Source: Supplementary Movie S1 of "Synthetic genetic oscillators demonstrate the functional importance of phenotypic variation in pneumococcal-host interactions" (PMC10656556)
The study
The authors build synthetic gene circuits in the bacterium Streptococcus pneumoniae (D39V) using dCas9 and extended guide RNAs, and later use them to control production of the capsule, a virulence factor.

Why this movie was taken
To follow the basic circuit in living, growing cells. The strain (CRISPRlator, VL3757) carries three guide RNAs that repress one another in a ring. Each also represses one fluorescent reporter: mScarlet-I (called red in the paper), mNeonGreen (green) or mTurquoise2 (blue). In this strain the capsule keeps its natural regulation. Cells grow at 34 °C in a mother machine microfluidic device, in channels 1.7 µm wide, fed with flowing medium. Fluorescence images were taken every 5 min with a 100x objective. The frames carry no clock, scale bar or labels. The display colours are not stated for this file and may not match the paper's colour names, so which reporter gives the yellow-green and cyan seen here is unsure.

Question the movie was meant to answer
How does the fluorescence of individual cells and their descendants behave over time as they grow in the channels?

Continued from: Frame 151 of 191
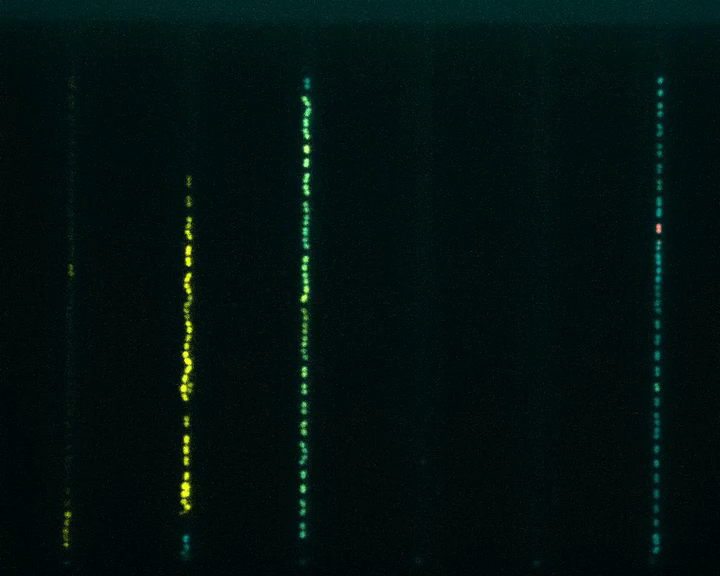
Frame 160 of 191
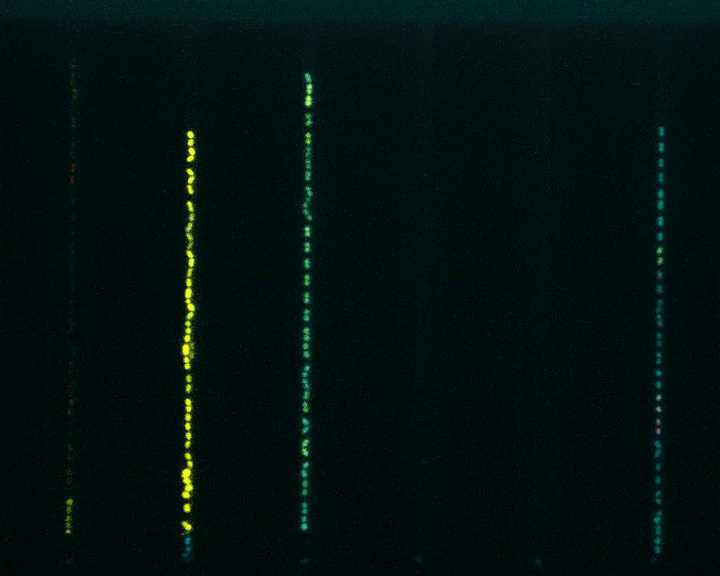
The third channel's closed-end lineage now closes the ring. Its inner cells expand about 1.8-fold, lose most of their yellow-green and keep their cyan level, as expected if yellow-green is repressed and cyan is being made. Their ancestors held the same wall position as they went from cyan through mScarlet-I to yellow-green, so one followed lineage has passed all three states and returned to the first, although the start of its first cyan phase was not seen. The brighter cells ahead are largely exported.

In the last channel, the cyan-to-mScarlet-I step starts again in a sublineage separate from the first. The original mScarlet-I pair stays bright until it is exported, so its return to yellow-green cannot be tested. Deeper in, four neighbouring cells, probably close kin, turn pale or pink over the last 15-20 minutes. A greenish pair further out keeps its signal despite 1.8-fold expansion behind it, so yellow-green is probably still being made.

In the first channel, a lone yellow-green pair is carried out among near-background kin, and a small group then shows faint mScarlet-I after little visible cyan. Reporter output may be low there.

The second channel sheds its dim tip, while the rest lengthens about 1.5-fold and stays intensely yellow-green, so synthesis continues.

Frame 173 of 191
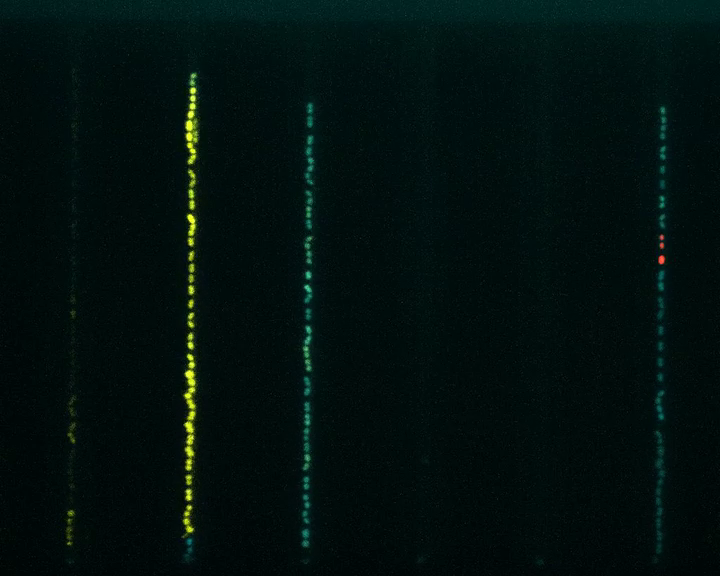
The last channel's cyan-to-mScarlet-I switch advances unevenly within one small kin group. Over 65 minutes its innermost member goes from pink to intensely mScarlet-I, and two smaller cells beside it redden later, so kin probably share a predisposition but not exact timing. The chain behind them expands about 2.2- to 2.5-fold, yet this group barely multiplies. Slow growth may therefore concentrate the reporter, leaving its health uncertain. The greenish pair further out is exported before its next state can be seen, while inner cyan cells dim somewhat, perhaps from early repression.

The third channel exports its yellow-green leaders and is now mostly cyan. Its inner cells hold cyan through roughly 2.4-fold expansion, so synthesis continues. The second channel's inner chain grows about 2.3-fold and stays strongly yellow-green, although its outer part breaks away.

In the first channel, the faint mScarlet-I group goes from two lobes to four in about 15 minutes while keeping its signal, so its state is probably passed to daughters, but it is exported before its next step. A few near-background cells deeper in regain yellow-green and expand as a small sublineage, so synthesis there has probably resumed.

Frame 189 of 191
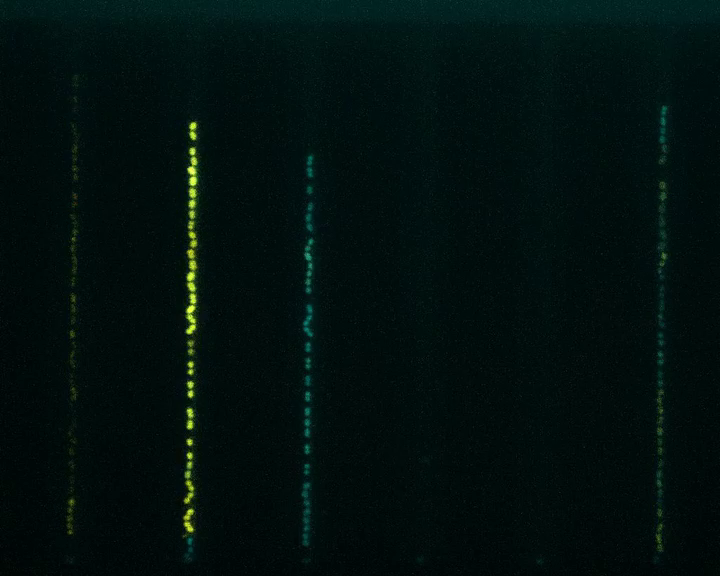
The ring is probably returning to yellow-green in two more channels. In the first channel, cells expand along most of the chain while gaining a dim yellow-green signal, after roughly three to four hours near background. Dilution cannot raise reporter, so the promoter is probably active again. Only a trace of cyan rose between the two yellow-green phases, and a few cells show faint mScarlet-I or turn orange now, so this lineage may be passing the middle states at very low output.

In the last channel, inner cyan cells fade and many turn yellow-green from about 55 minutes on, first in patches. Their mScarlet-I phase was not seen: it may have been weak or brief, so my strict order is less secure for this channel. The mScarlet-I trio is exported without dividing appreciably, while the cells behind it double in roughly 50-55 minutes.

The third channel loses its remaining greenish cells to the flow and becomes more uniformly cyan. After an early detachment, the second channel's inner chain doubles in about 50 minutes yet stays bright, implying continued synthesis. Its cyan share rises steadily by about half in the second part of the interval, so it is probably beginning the yellow-green-to-cyan step.

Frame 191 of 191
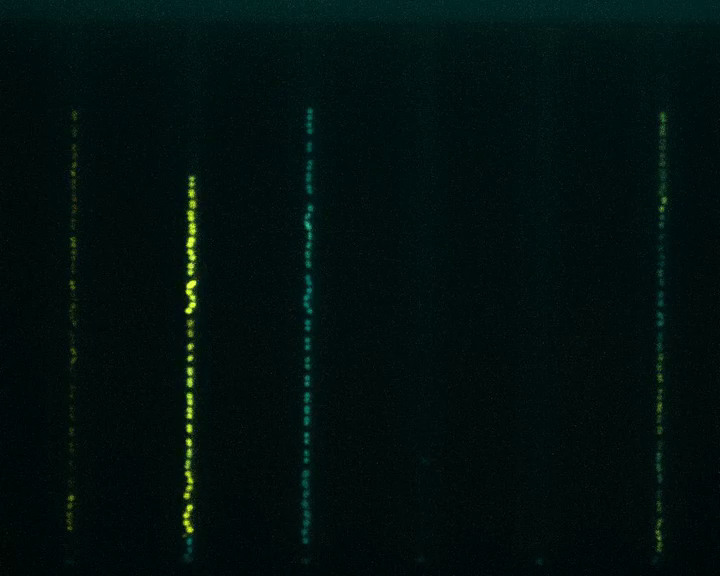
The ring's states hold through these last 10 minutes, as expected when earlier switches took about an hour, while growth and flow still decide which cells remain. In the last channel, the leading cyan cells leave within 5 minutes, so the tip becomes yellow-green by export, not switching. The second channel then loses its leading cells abruptly, probably by detachment. Its remaining chain stays bright and keeps the small cyan gain, consistent with an early switch that the movie ends too soon to follow. The third channel lengthens about 1.1-fold and stays cyan.

The first channel keeps its dim yellow-green along most of the chain. A few outer cells look faintly orange, probably residual mScarlet-I, weak support for an intermediate phase at low output.

The movie ends with lineages in different phases. It supports heritable, self-timed switching. The third channel's closed-end lineage completed the three-reporter loop once, and the first and last channels returned to yellow-green with weak or unseen intermediate signals; no lineage is followed long enough to show repeated, regular cycles.

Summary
Each pneumococcus carries dCas9 and three guide RNAs that repress one another in a ring, and each guide also silences one reporter. A reporter rises when its promoter is released. Yellow-green and cyan fade at about the rate expected from growing cells sharing out protein, so they lag behind promoter state; mScarlet-I falls faster. Few cells are present at the start, most mainly cyan. From about 2 h, mScarlet-I appears in separate sublineages, while yellow-green groups form and are exported in the last channel. By 5-8 h, yellow-green replaces mScarlet-I in the first and third channels, and cyan begins replacing yellow-green in the last. The second channel lags, becoming yellow-green after about 9 h and gaining a little cyan at the end. The third turns from yellow-green to cyan between about 9 and 14 h. The last is cyan by 10 h, has scattered mScarlet-I from 12 h, and partly returns to yellow-green by 15.7 h. The first regains dim yellow-green from about 13.5 h. Growing chains typically double in 45-70 minutes.

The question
Largely answered. Fluorescence changes successively and is inherited: descendants usually share a state for several divisions, switch over roughly an hour, and drift out of step with other lineages. The third channel's closed-end lineage stays in view and goes from cyan to mScarlet-I at about 3.2 h, to yellow-green at about 5 h, and back to mainly cyan by about 12 h, so one followed lineage completes the loop once. Yellow-green rises again about 8-9 h after its first rise in the first channel and about 12-13 h after in the last, although mScarlet-I is weak or unseen between. This brackets the 10-12 h period of an E. coli CRISPRlator (PMC7265303). Export, the lagging second channel, and only about one cycle in four channels leave regularity untested.

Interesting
First, mScarlet-I often starts in single cells or pairs, and in cells turning yellow-green its summed signal drops eight- to tenfold in about 40 minutes, within one doubling, while non-switching mScarlet-I cells stay bright. This is too fast for dilution and argues against bleaching. The protein may be turned over, although the display range may exaggerate the fall. Confident that dilution is insufficient, not about the cause. Test: shut off mScarlet-I alone and measure its loss in raw images.

Second, several cells that barely grow keep one signal for hours: the first channel's closed-end group does not lengthen after about 8.3 h and loses only about 40% of its yellow-green, and cyan cells at the second channel's closed end lose under 20% in over 3 h. Growth may set the clock by diluting guides, dCas9 or reporters; alternatively, these cells may be unhealthy, or only their reporter persists. Confident about the association, not the cause. Test: vary growth rate through the medium while reading guide RNA levels or using unstable reporters.

Third, first-channel cells grow near background for about 3-4 h, with only traces of cyan and mScarlet-I, then regain dim yellow-green, while the second channel stays bright. This may reflect a heritable low-output circuit state, mutation, or several guides being high together. Low confidence. Test: recover and sequence such cells, and measure guides and dCas9.

